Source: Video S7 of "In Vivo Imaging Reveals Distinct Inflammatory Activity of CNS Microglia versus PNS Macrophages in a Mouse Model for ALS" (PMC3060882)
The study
The authors use time-lapse two-photon microscopy in living, anaesthetised mice to film microglia and axons in the spinal cord, and macrophages and axons in peripheral nerves and roots. They compare SOD1-G93A mutant mice at several disease stages with non-mutant controls, and test how the cells behave at baseline and after cutting a single axon with a laser.

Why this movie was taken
It is the control for the lesion experiments in the superficial dorsal column of the lumbar spinal cord, which carries mainly ascending fibres. The mouse is a 90-day-old control without the SOD1 mutation. Green is EGFP in microglia (CX3CR1-EGFP), also present in monocytes inside blood vessels; red is EYFP in axons of projection neurons (THY1-EYFP), shown in false colour. Single panel, rostral to the left. Each frame is a maximum intensity projection of a z-stack, about 80 s apart, from -7 to 73 min; the laser cut is at 0 min, and the lesion site is autofluorescent and marked by an arrow. Scale bar 20 µm.

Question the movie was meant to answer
What do microglia and axons in the dorsal column of a control mouse do before and after a single axon is cut by laser?

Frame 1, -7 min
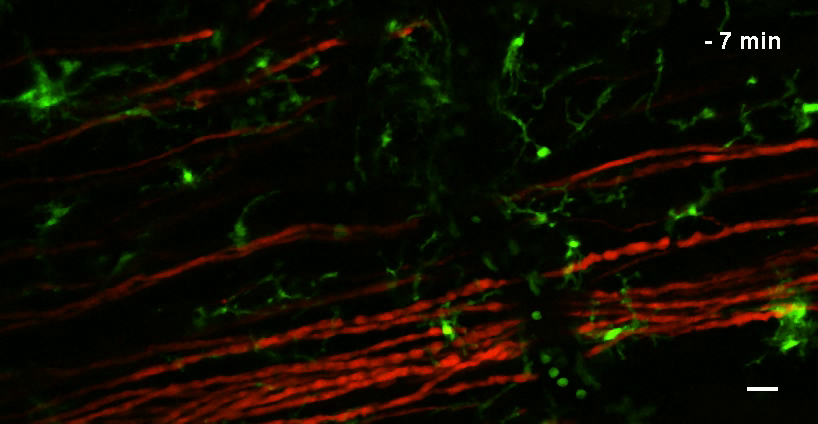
The superficial dorsal column carries mainly ascending fibres, largely central branches of sensory neurons whose cell bodies lie in the dorsal root ganglia. Cutting one should therefore leave a caudal stump still attached to its soma and a rostral segment cut off from it. EYFP fills the axons' cytoplasm and reports their continuity. Here most run as smooth or gently undulating parallel cables and a few are beaded, with no swollen end bulbs or fragments. The apparent break in many of them along a dark band is most likely shadowing by an overlying blood vessel, since axons continue on both sides.

EGFP marks microglia, the resident immune cells, spread between the fibres as small somata with thin, branched processes. Several lie close to axons, including one in the close-up whose soma sits between axons and sends a process toward a beaded one. They are not gathered around any one point, which fits surveillance rather than a response to injury. The smooth, round EGFP-positive cells in the dark band are probably monocytes inside the vessel.

In healthy brain, microglia continually extend and retract processes, and ATP from damaged tissue draws those processes to an injury through P2Y12 receptors. The laser cut will test whether these microglia respond similarly, and how the severed axon behaves. A single frame cannot yet show motility.

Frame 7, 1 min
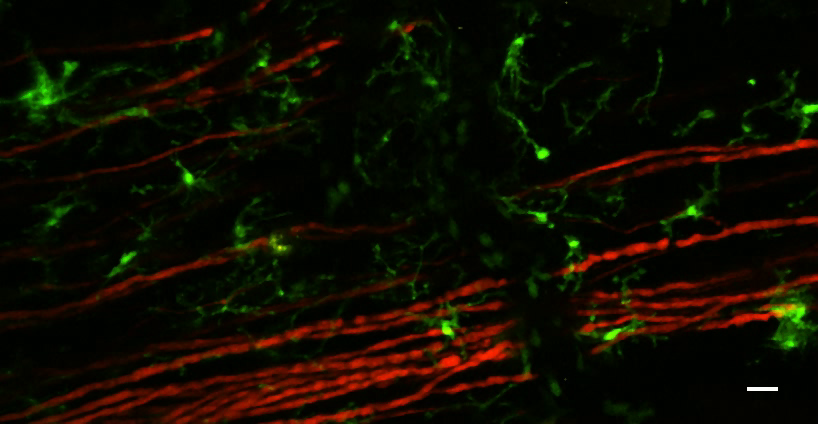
Before the cut, the microglia are surveying. Their somata hold position while their fine processes extend, retract and change shape from minute to minute, with no shared direction. In the close-up, one cell remodels processes on both sides of its fixed soma, and one of them repeatedly reaches the edge of a gap about 5 µm wide in a beaded axon. This is probably a node of Ranvier, since the gap was there before the cut and does not widen. The cluster of round EGFP-positive cells in the vessel had gone by the next time point, as expected of monocytes carried in blood.

At 0 min the laser hits one axon rostral to the vessel, leaving a small autofluorescent spot close to a microglial soma already there. This axon looks double in places, so a second strand lying against it may also be hit. By 1 min EYFP still reaches close to the spot from both sides and looks thickened against it rostrally; neighbouring axons look intact. The nearest microglia already begin to respond: within the first minute or so, many fine processes with swollen tips appear between the cut and the cell below it, where few were seen before. They do not yet converge on the spot, so damage signals such as ATP may only just be reaching these cells.

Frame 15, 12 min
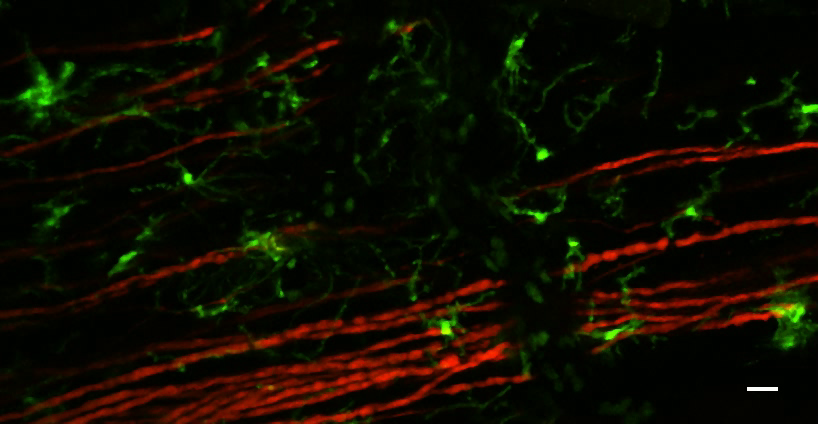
The microglia nearest the lesion have switched from surveying to a directed response. The cell beside the cut withdraws the processes that pointed away from the axon within about 5 to 7 min, and its EGFP becomes concentrated on the lesion. The swollen-tipped processes of the cell below move inward over the same minutes and draw out into long, thin strands; processes from the cell above the axon, and less clearly from the vessel side, also turn toward the spot. By 12 min they form a compact tuft around it. Autofluorescence adds to the signal there but cannot explain the reoriented processes.

The more distant somata stay in place, so this is process outgrowth rather than migration. ATP leaking from the cut axon and acting through P2Y12 is the likely cue, though not tested here. Microglia caudal to the vessel, including the one near the presumed node, keep remodelling without turning toward the lesion, so the response is local.

The severed axon is already breaking down on both sides. Caudally, where the stump is still attached to its soma, EYFP thins from about 7 min and by 12 min is almost gone from a gap about 30 µm from the cut. Rostrally the axon becomes uneven and beaded without a clear break. Neighbouring axons remain continuous, which suggests a confined injury.

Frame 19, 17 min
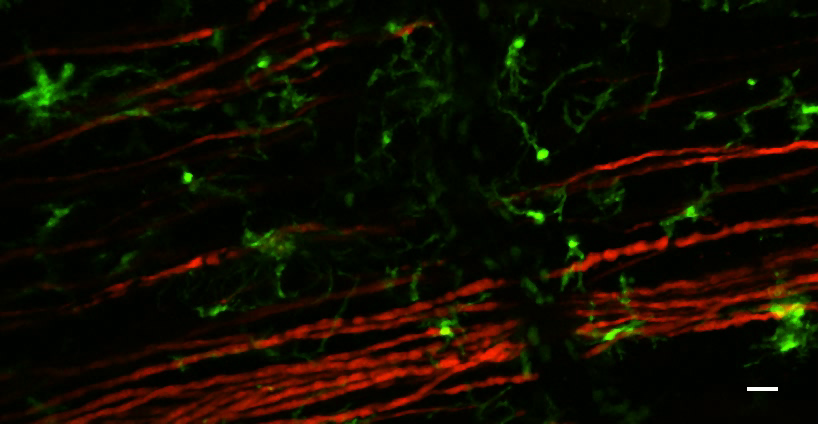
The severed axon now breaks down on its rostral side too, in the segment cut off from its cell body. From about 13 to 16 min, EYFP gathers into a brighter stretch whose near end lies roughly 45 µm from the lesion. By 17 min that end is beaded, with a narrow, dim gap beside it, and a second dim break shows about 95 µm from the cut. Farther rostrally the axon turns granular and loses much of its EYFP while its neighbours do not. Calcium entry and cytoskeletal breakdown probably cause this; in other spinal axons, fragmentation spreads both ways from a laser cut within minutes to hours (PMC6588497). The caudal gap also persists, leaving a short EYFP-filled stump next to the cut.

The microglial tuft still covers the cut, so the response is now holding rather than expanding, and the surrounding somata have not moved in. Its dimming at 17 min is not evidence of withdrawal: the imaged depth shifts then, weakening many cells and bringing other axons into view.

Caudal to the vessel, the microglial process keeps touching and leaving the presumed node, whose gap stays the same width, so surveillance continues there.

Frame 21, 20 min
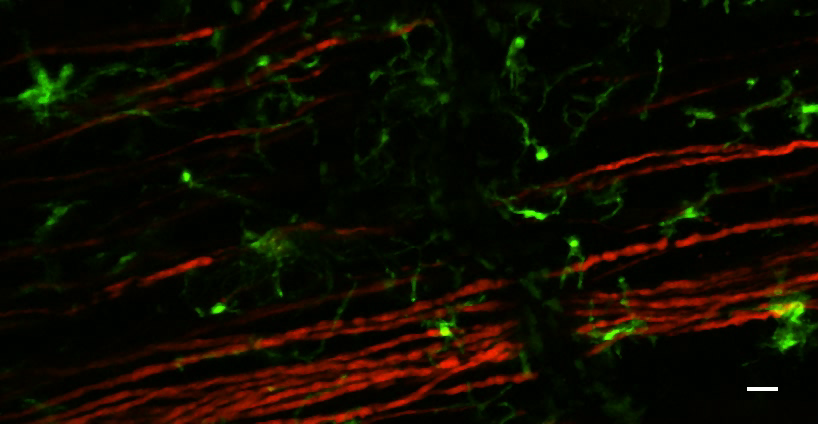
The cut-off rostral segment of the severed axon is breaking up. Its swelling ends abruptly at 20 min, and the dim EYFP stretch that linked it to the lesion at 17 min is almost gone. The second break farther rostrally is still there, leaving a short piece beyond it, and EYFP beyond that keeps fading. Early fragmentation, probably driven by calcium-activated proteases, fits better than simple retraction, because breaks lie on both sides of that piece. A focus shift could exaggerate them, since some other rostral axons also dim, but the neighbouring axon loses only a little signal. On the caudal side, the EYFP close to the cut is a short remnant, still separated by the earlier gap from the rest of the stump, so both sides are affected. Neighbouring axons show no similar breaks.

The microglial tuft holds at the lesion, with fine strands and one thick process from the cell above converging on it, and does not extend along the axon to the new gaps. Caudal to the vessel, the microglia keep surveying: one shortens an upper process while its lower one stays near the unchanged presumed node.

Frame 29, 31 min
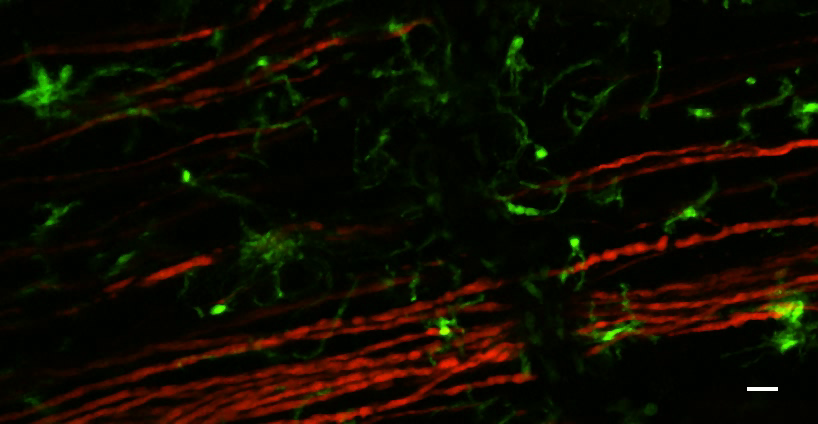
The break in the severed axon's cut-off rostral segment is holding, which confirms early fragmentation rather than a passing focus shift. From 20 to 31 min the bright swelling keeps its abrupt end short of the lesion and grows thicker, and EYFP does not return to the gap. Beyond the short piece, EYFP falls almost to background out to the edge of the field, about 170 µm from the cut, while the axon beside it keeps its signal. Fragmentation therefore covers the whole rostral stretch in view. On the caudal side, the remnant next to the cut dims and rounds into a bead about 25 µm from it, still separated from the rest of the stump. Neighbouring axons stay continuous.

Microglial processes still form a tuft around the lesion, with fine strands reaching in from nearby. Containment of debris is a plausible role, but engulfment is not shown. One microglia at the caudal edge of the vessel stretches, and its bright body shifts about 9 µm toward the vessel. It is still far from the cut, so I cannot call this recruitment.

One process reaches the presumed node at about 21 min, pulls back by 24, returns at 26 and is shorter again by 31. The gap stays the same width, so these brief contacts do no visible damage to the axon.

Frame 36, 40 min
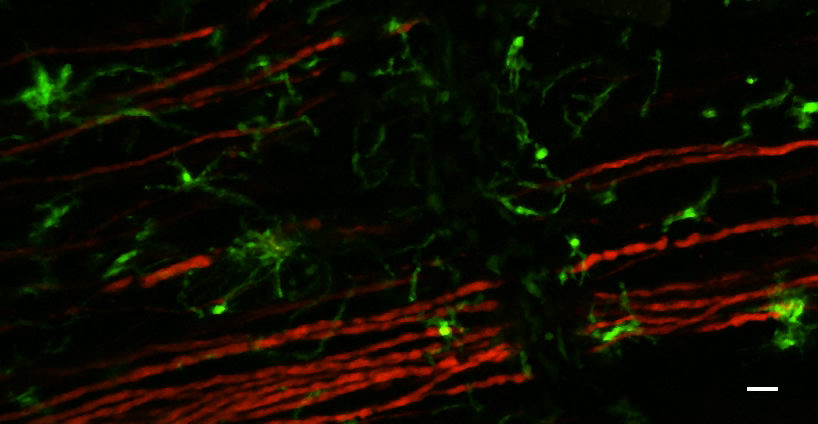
Microglia now start to contact the axon fragment itself. From about 36 min a process from the cell at the rostral end of the swelling runs along it, and by 40 min EGFP overlies part of the swelling; the tuft's rostral edge advances toward its other end. That cell also brightens as depth drifts, but when it was as bright at 12 to 16 min no such strand lay along the axon. Contact with debris is therefore likely, though engulfment is not shown.

The severed axon changes little in length. Its swelling still ends abruptly short of the lesion but thickens to about 8 µm, and EYFP does not return to the gap. The early breakdown has slowed, and the caudal remnant stays a small isolated bead. Wallerian degeneration of the remaining length is known to follow later, over many hours to days.

Processes still ring the cut, with long strands reaching it from the cell below, so the recruiting cue or adhesion to debris probably persists.

Caudal to the vessel, the microglial process has drawn back from the presumed node and now stays about 9 to 12 µm away, short of contact. The gap is unchanged.

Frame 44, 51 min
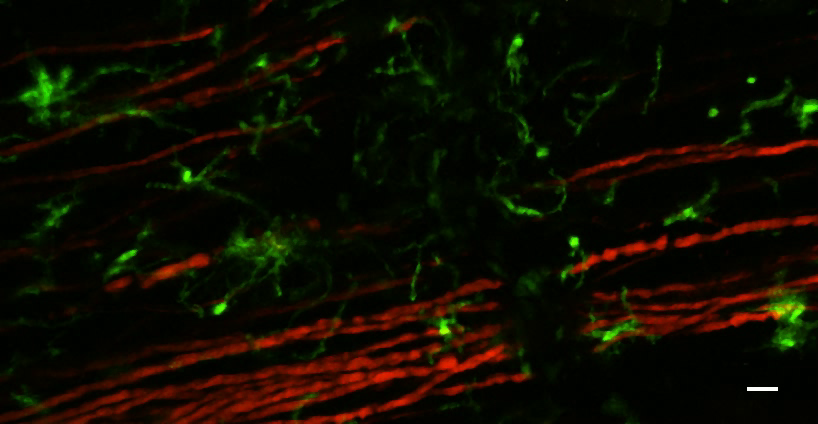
The response at the cut is being maintained while contact with the axon fragment grows. From 40 to 51 min, EGFP strands from the microglia at the rostral end of the swelling lie along its edge and across its surface, and EGFP in the tuft becomes denser on the side facing the swelling. The EGFP signal over the swelling stays above the level in uninjured axons, so it is more than spill-over of EYFP. Wrapping of the fragment is a reasonable reading; engulfment is not proven. The cell below still sends long strands into the cut, and no soma moves in.

The cut-off rostral segment keeps its swelling and EYFP-free gap, with no clear new break. Most fragmentation was therefore over within about half an hour, and what remains are two rounded pieces. Neighbouring axons remain continuous.

Caudal to the vessel, the microglial process near the presumed node draws back slightly further, while the soma and the node's gap stay unchanged. This cell shows no sign of being recruited to the lesion.

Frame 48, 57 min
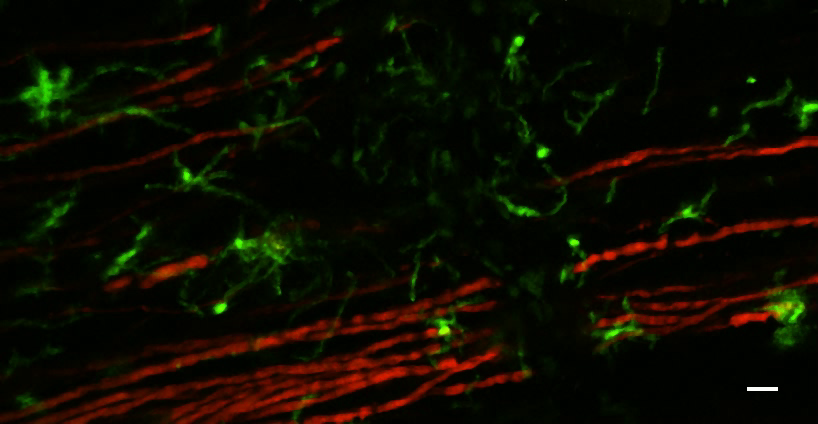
The injury site remains in its maintenance phase. Microglial processes still enclose the cut, and the cell below keeps its long strands in it. From 54 to 57 min, EGFP concentrates at the tuft's rostral edge, perhaps the soma of the cell beside the lesion coming into clearer view, while the strands look more distinct. The imaged depth also shifts, so I would not call this new recruitment or withdrawal. EGFP strands still run along the axonal swelling, nearly linking the cell at its rostral end to the tuft. The swelling is slightly shorter than at 40 min and the gap beside it stays free of EYFP, which fits slow rounding-up of a severed piece; no further break is clear.

Caudal to the vessel, the microglia keep surveying. The process facing the presumed node thins, then bends and extends back toward the axon between 54 and 57 min, while its soma stays put. This reverses the slight withdrawal seen earlier, and the node's gap is unchanged. One lower axon seems to end abruptly at 57 min, but several nearby axons dim too, so changing depth is likelier than new degeneration.

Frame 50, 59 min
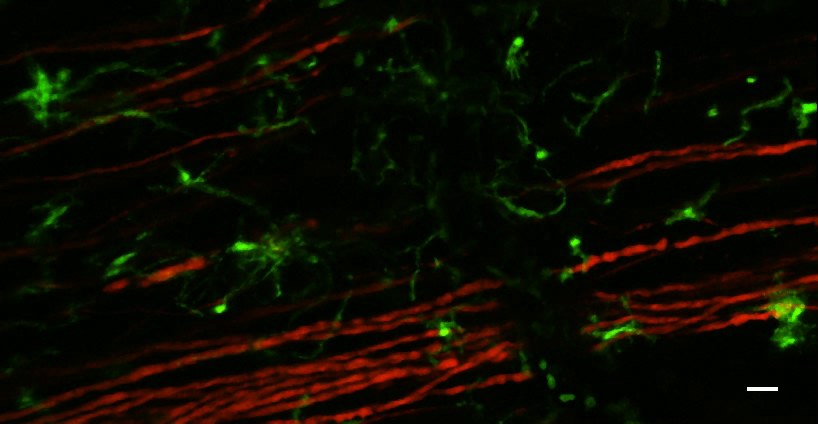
The axon that seemed to end abruptly caudal to the vessel at 57 min is intact. By 59 min its EYFP again runs on toward the microglial cluster and joins its fainter continuation, while other axons on both sides of the vessel come into view in the same step. A depth shift explains this, and it confirms that the injury has not spread to these fibres.

The severed axon's swelling and EYFP-free gap persist through that shift, so the gap is unlikely to be a focus artefact. Microglial processes still surround the cut, with the long strands from below in place and no soma moving in.

Several round EGFP-positive cells appear along the lower part of the vessel band. They are probably monocytes in the blood, but with the depth change they may simply have come into view; nothing shows them leaving the vessel or heading for the lesion.

The microglial process by the presumed node is slightly shorter, and the gap is unchanged.

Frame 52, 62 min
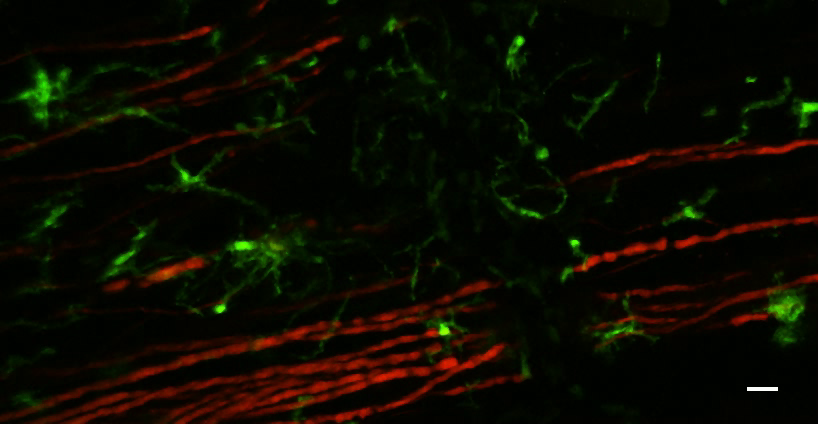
The injury site stays in its maintenance phase. Microglial processes still enclose the cut and the cell below keeps its strands there, while the severed axon's swelling and EYFP-free gap are unchanged. EGFP strands still lie along the swelling, and since they are there at both 59 and 62 min while the imaged depth shifts, this contact is unlikely to be a focus effect. The two cells flanking the swelling look longer or more branched by 62 min, but existing processes coming into focus explain that as well as new outgrowth. The lower axon caudal to the vessel again seems to end short of the microglial cluster. Since it was continuous at 59 min, this is the same depth effect, not degeneration.

The round EGFP-positive cells along the lower vessel are nearly all gone by 61 min, when most nearby axons still look much as before. That favours monocytes carried off in blood over cells leaving focus, with none seen entering the tissue.

Near the presumed node, the microglial soma holds and its short processes change only slightly, beside an unchanged gap.

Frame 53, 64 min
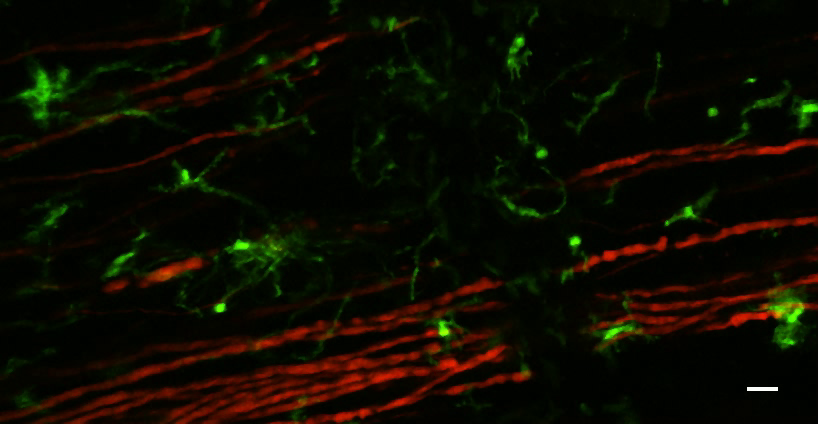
The injury site is still in its maintenance phase at 64 min. Microglial processes enclose the cut and the cell below keeps its long strands there, while the severed axon's swelling and EYFP-free gap persist. Most other axons brighten together, and the lower axon caudal to the vessel again runs into and past the microglial cluster, so this is another depth shift, not axonal recovery. The two cells flanking the swelling look shorter or less branched again, which weakens the case for new outgrowth at 62 min, but EGFP still overlies the swelling, so the contact itself holds.

Near the presumed node, the microglial soma stays put while its short upper process disappears and the one facing the axon narrows to a small, bright tip. This is probably continued surveillance, since the axon beside it keeps much the same brightness, although some of the change may be depth. The process stays short of the axon and the node's gap is unchanged, with still no sign of this cell being drawn toward the lesion.

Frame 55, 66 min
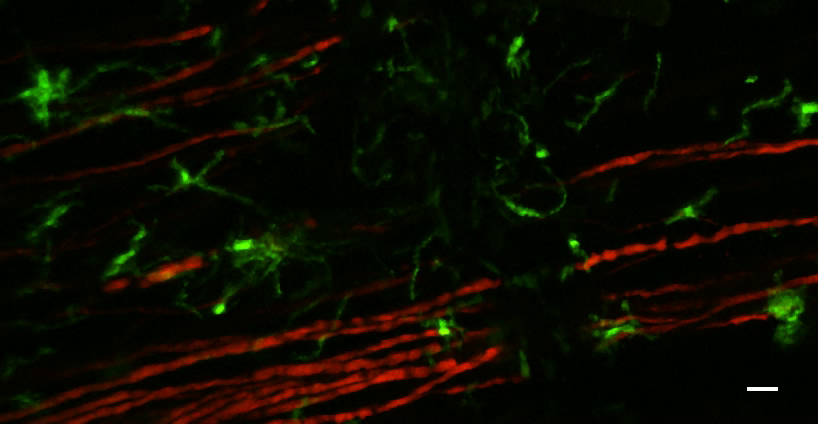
The injury site stays in its maintenance phase, with no new biological event I can separate from depth drift. Microglial processes still enclose the cut, and the long strands from the cell below remain in place. The severed axon keeps its swelling and EYFP-free gap, and EGFP strands still lie along the swelling.

The two microglia flanking the swelling look longer or more branched again by 66 min, just as several axons dim and the lower caudal axon once more appears to stop at the microglial cluster. This repeats the 62 min pattern, so this extra branching follows imaging depth and is not evidence of further recruitment beyond the contact already made. A small round EGFP-positive cell caudal to the vessel fades gradually over the same steps, which fits leaving focus better than being swept away in blood.

Near the presumed node, the microglial soma holds. Its axon-facing process loses its bright tip but stays short of the axon, whose gap is unchanged. Any surveillance movement here is small, and the cell is still not drawn toward the lesion.

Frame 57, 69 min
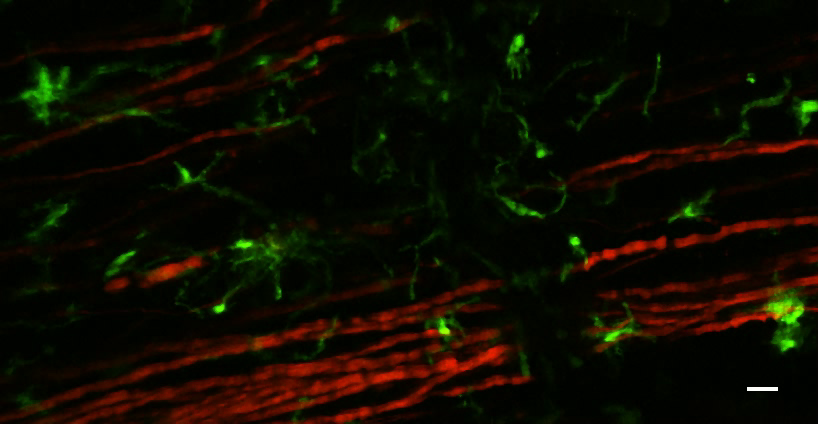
The injury site stays in its maintenance phase, and most of what changes by 69 min is another depth shift. Between 68 and 69 min, uninjured axons brighten together on both sides of the vessel, and the lower caudal axon again runs into the microglial cluster instead of stopping short. That cluster's lower lobe brightens in the same step, so I would not read it as activation.

The severed axon's swelling and EYFP-free gap persist while its neighbours come into view, which again supports a real local loss of continuity, without further retraction. Microglial processes still enclose the cut, and the cell below stays connected to it. The EGFP-bright body beside the lesion and the two cells flanking the swelling look smaller or less branched, but this follows depth as before and is not evidence of disengagement.

Near the presumed node, the microglial soma holds, its processes change little, and the gap keeps its width. This cell is still not recruited.

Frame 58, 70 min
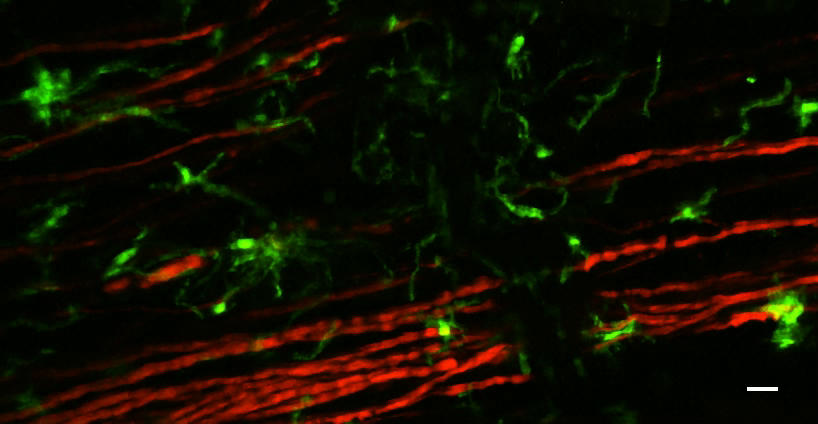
The injury site is still in its maintenance phase, with no new event over this last minute. Microglial processes enclose the cut and the cell below keeps its strands there, while the severed axon's rostral swelling and EYFP-free gap persist without further retraction. The EGFP strands around the swelling look brighter and reach its end facing the lesion, and the two flanking microglia look slightly longer or more branched. Almost everything in the field brightens in this step, so this shows the existing contact more clearly rather than new recruitment.

Caudal to the vessel, the microglial cell among the lower axons flattens, its upper process becoming shorter and fainter while its body stays in place. The axons around it remain visible, so some of this may be ordinary process remodelling, though a single step cannot exclude depth. The cell near the presumed node holds its soma and short processes, and the gap keeps its width. The lower axon still reaches the microglial cluster, and its brighter EYFP probably reflects focus rather than swelling.

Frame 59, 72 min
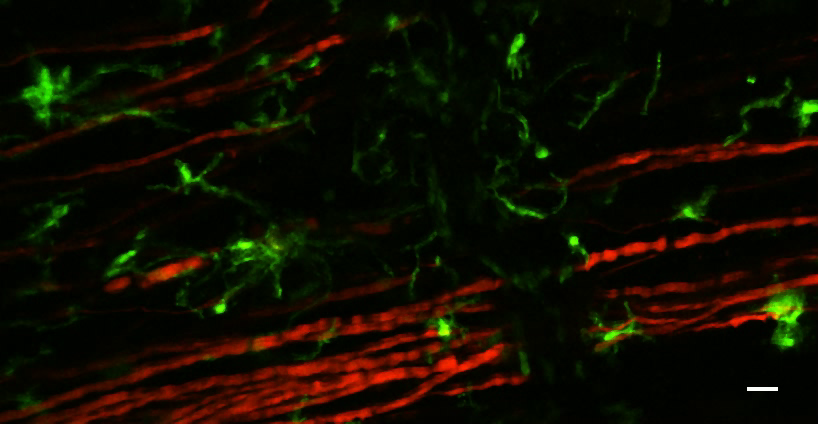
The system ends this interval as it began. Microglial processes still enclose the cut with strands running in from the cell below, and EGFP strands still lie along the severed axon's rostral swelling. The swelling stops short of the lesion with EYFP still missing from the gap. The short piece rostral to it looks more sharply separated, but one step at changing focus does not show a new break.

Caudal to the vessel, the microglial cell among the lower axons shows its thin upper process again, reversing the flattening at 70 min. That fits a small surveillance movement or focus, not a lasting retraction. The lower axon's bright stretch beside the microglial cluster looks thinner, which supports focus over swelling. The cell near the presumed node keeps its soma in place beside an unchanged gap.

Over about 70 min after the cut, then, nearby microglia send and hold processes at the lesion without a soma moving into it, and later contact the swollen fragment, while more distant cells keep surveying. Breakdown is confined to the severed fibre, but there it reaches both sides of the cut and, rostrally, the edge of the field.

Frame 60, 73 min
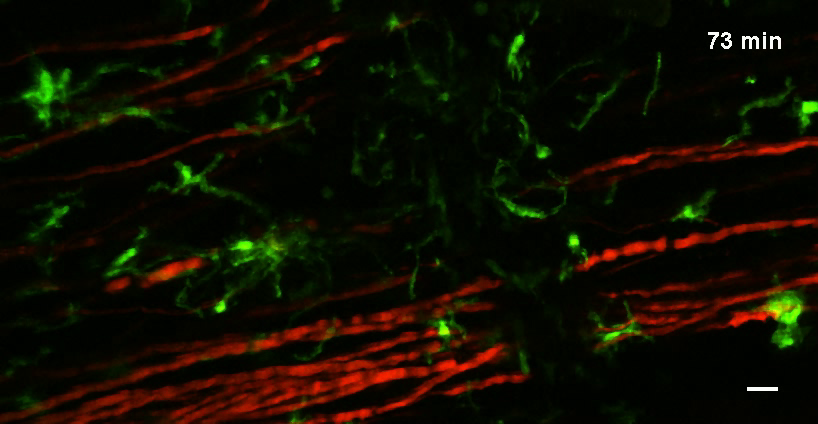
The system does not visibly change in this last step, so the recording ends in the maintenance phase. Microglial processes still enclose the cut and lie along the swelling, though the finer strands in the tuft look dimmer. The surrounding somata stay in place, and one dim frame does not show that the cells are letting go. The severed axon keeps its rostral swelling and EYFP-free gap, and the short piece beyond the swelling stays separate without moving away. These two rounded pieces are nearly all that remains of the fibre in the rostral field, and the caudal bead is still isolated, so the breakdown has affected both sides of this one fibre and spared its neighbours.

Caudal to the vessel, the lower axon's EYFP again looks thick and stops at the microglial cluster, reversing its thinner look at 72 min. This again fits focus rather than swelling or a break. The microglial cell near the presumed node keeps its soma and reshapes its short processes only slightly. The gap beside it is as wide as before, which fits stable axon anatomy rather than spreading injury, and this cell has not been drawn toward the lesion.

